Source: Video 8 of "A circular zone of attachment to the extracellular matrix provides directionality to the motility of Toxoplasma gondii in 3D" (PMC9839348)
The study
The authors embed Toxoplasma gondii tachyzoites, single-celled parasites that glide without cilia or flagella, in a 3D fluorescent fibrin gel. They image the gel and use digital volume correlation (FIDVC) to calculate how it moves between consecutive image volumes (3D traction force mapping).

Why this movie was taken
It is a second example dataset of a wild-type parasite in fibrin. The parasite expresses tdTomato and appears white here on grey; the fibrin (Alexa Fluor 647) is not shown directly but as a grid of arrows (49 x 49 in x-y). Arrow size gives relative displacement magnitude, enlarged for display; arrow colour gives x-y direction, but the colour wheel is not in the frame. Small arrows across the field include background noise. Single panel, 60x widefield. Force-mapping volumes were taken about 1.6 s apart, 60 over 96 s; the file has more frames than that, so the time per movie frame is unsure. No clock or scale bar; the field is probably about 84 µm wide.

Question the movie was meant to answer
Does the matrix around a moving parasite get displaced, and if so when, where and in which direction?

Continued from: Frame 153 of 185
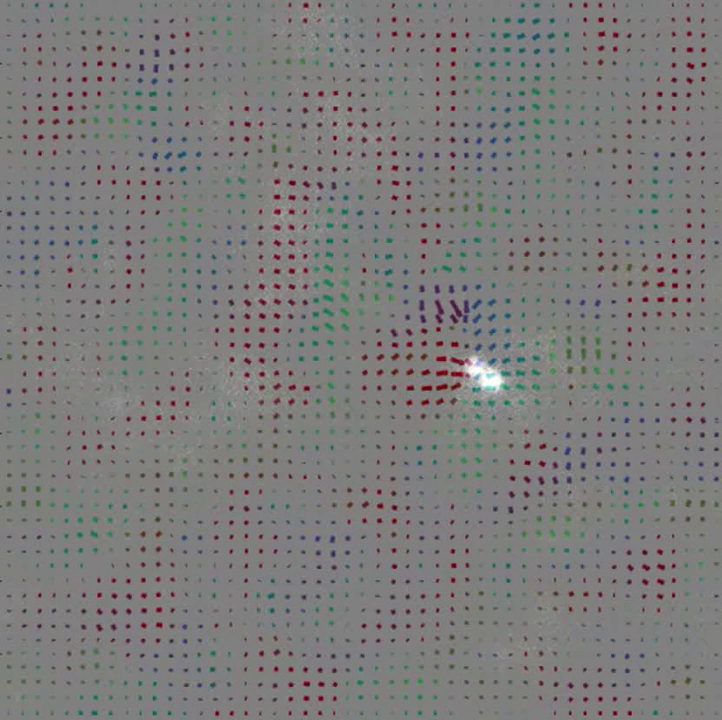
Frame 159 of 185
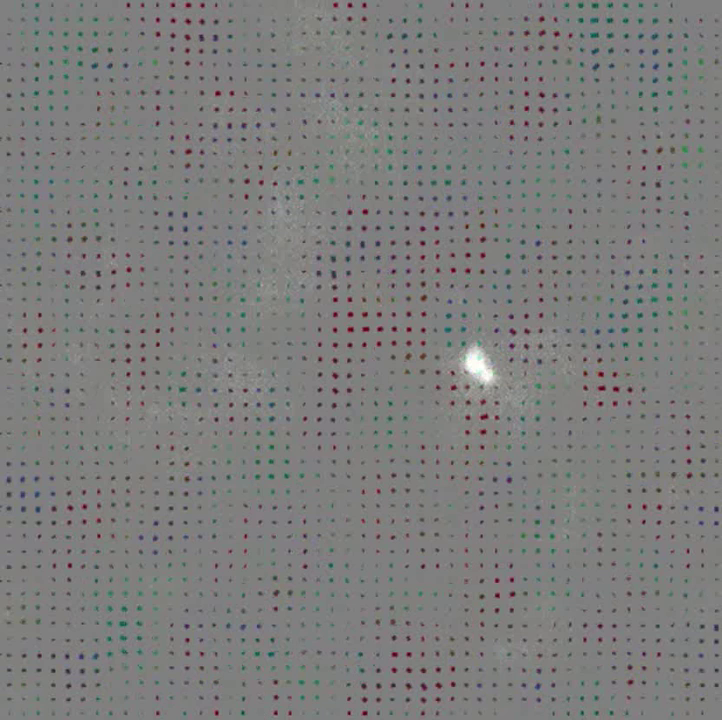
The parasite appears to have pushed most of its body through the narrow site, and the pull on the fibrin has died away. In this fresh map the front lobe is now the larger, the rear lobe has shrunk, and the waist, now a shallow notch, stays in nearly the same part of the gel as the cell advances by about 1 µm. That was the pattern expected of a true constriction, although 3D rotation could mimic some of it.

Fibrin around the cell now moves no more than the distant background. No convergence remains at the site or ahead of the front lobe, so the parasite has not started a visible new grip. A small patch behind the tail reverses its earlier direction, which could be slight recoil, but it is no stronger than patches elsewhere.

Probably the inward loading came as a burst lasting a few steps, and the body then slid through fibres already gathered. Whether those fibres stay taut or relax slowly is unresolved.

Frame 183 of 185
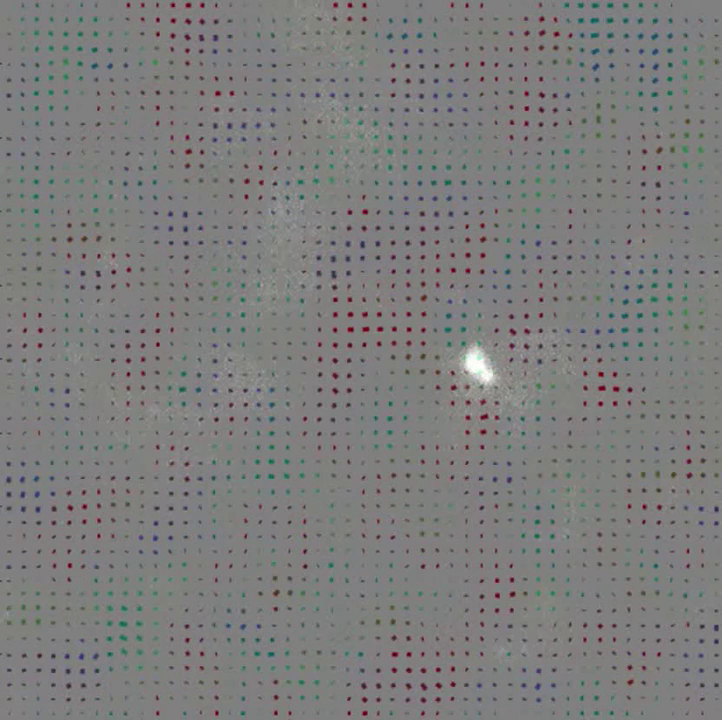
The tachyzoite and the fibrin show no new behaviour. The cell keeps its two-lobed outline and place, and the weak displacements beside it and far away stay fixed, so the movie is most likely holding on its last time point. The quiet gel is therefore known from one map only, and does not show that the parasite has stopped or that the fibres have settled.

That map still matters, because the cell had advanced about 1 µm with no fibrin movement above background. Gliding probably needs only small, nearly balanced traction for most of the time, below what this method detects, while squeezing through a narrow site needs much more. Across the movie, the matrix is displaced in a brief burst, apparently inward from nearly all sides, around the front of the cell before most of its body passes. Whether myosin A-loaded adhesins at a ring do this remains inference, and no clear recoil was seen before the movie's end.

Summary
A Toxoplasma tachyzoite glides by secreting adhesins at its front, which in other work couple the matrix to myosin A-driven actin. Here it advances about 5 µm, roughly one body length, with its surroundings shown as six displacement maps, each held for about 30 frames. If these are consecutive volumes, they span about 8-10 s, and the steps of about 1 µm match the ordinary mean speed in 3D Matrigel, 0.6 µm per second (PMC3906025).

In the first map (frames 1-38), fibrin beside the cell barely exceeds background. In the second (39-71), it is drawn toward a point off the leading end. In the third and fourth (72-101, 102-131), the pull strengthens and comes from nearly all sides as the cell creeps forward. By 132-158 the body lies across this site, with a waist near it, and the displacements weaken. By 159-185, most of the body appears to be through and the fibrin is quiet. Probably the parasite gathers fibres at a narrow passage, then slides through, but neither motor nor adhesins are imaged.

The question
Mostly yes; the movie answers it partly. Compared with frame 1, fibrin near the parasite is clearly displaced in frames 62, 99 and 124, and returns to background by 183, although the cell has advanced. Displacement is therefore a burst, strongest before most of the body passes. It is centred on a site at the front of the cell, reaches about 10 µm on one flank, and fades within about 3 µm behind the tail. Direction is inward: the arrows start at grid points, so they can be read without the key, and near the cell most point to that site. From frame 72 to 158 the site stays in the same part of the gel, within about one arrow spacing (1.7 µm), while the cell moves on about 2 µm. Only six time points, one cell and an x-y view limit timing and generality.

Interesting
1. The pull stays fixed in the gel, and so does the waist while the rear lobe shrinks (132-185), suggesting a ring-like constriction. A brightfield movie from the same study shows a parasite squeezing through such a narrow site in about 5 s. Confidence is moderate, because arrows cross the waist and rotation could mimic it. Imaging an adhesin with membrane and fibrin in 3D, and repeating with myosin A- or MIC2-deficient parasites, would test whether the ring is active.

2. No clear recoil follows the pull. The same mapping of another wild-type parasite does show outward patterns after inward ones, so recoil can be detected. Here fibres may stay held, relax slowly or be permanently rearranged; I cannot choose, since the maps show step-to-step movement. Comparing each volume with an undeformed reference, then halting actin with cytochalasin D, would separate these.

3. An aligned band several cell lengths ahead is strong at 99 and 124 but gone by 183, like the burst. It moves roughly toward the parasite, as strain carried along fibres could, but fibrin on its near side moves the opposite way, as around a separate source. Faint tdTomato-channel haze beside it stays unchanged after the band has gone, so it gives no sign of a passing out-of-focus parasite. Confidence is low. Deeper z-stacks, fibre imaging and parasite-free gels would test this.

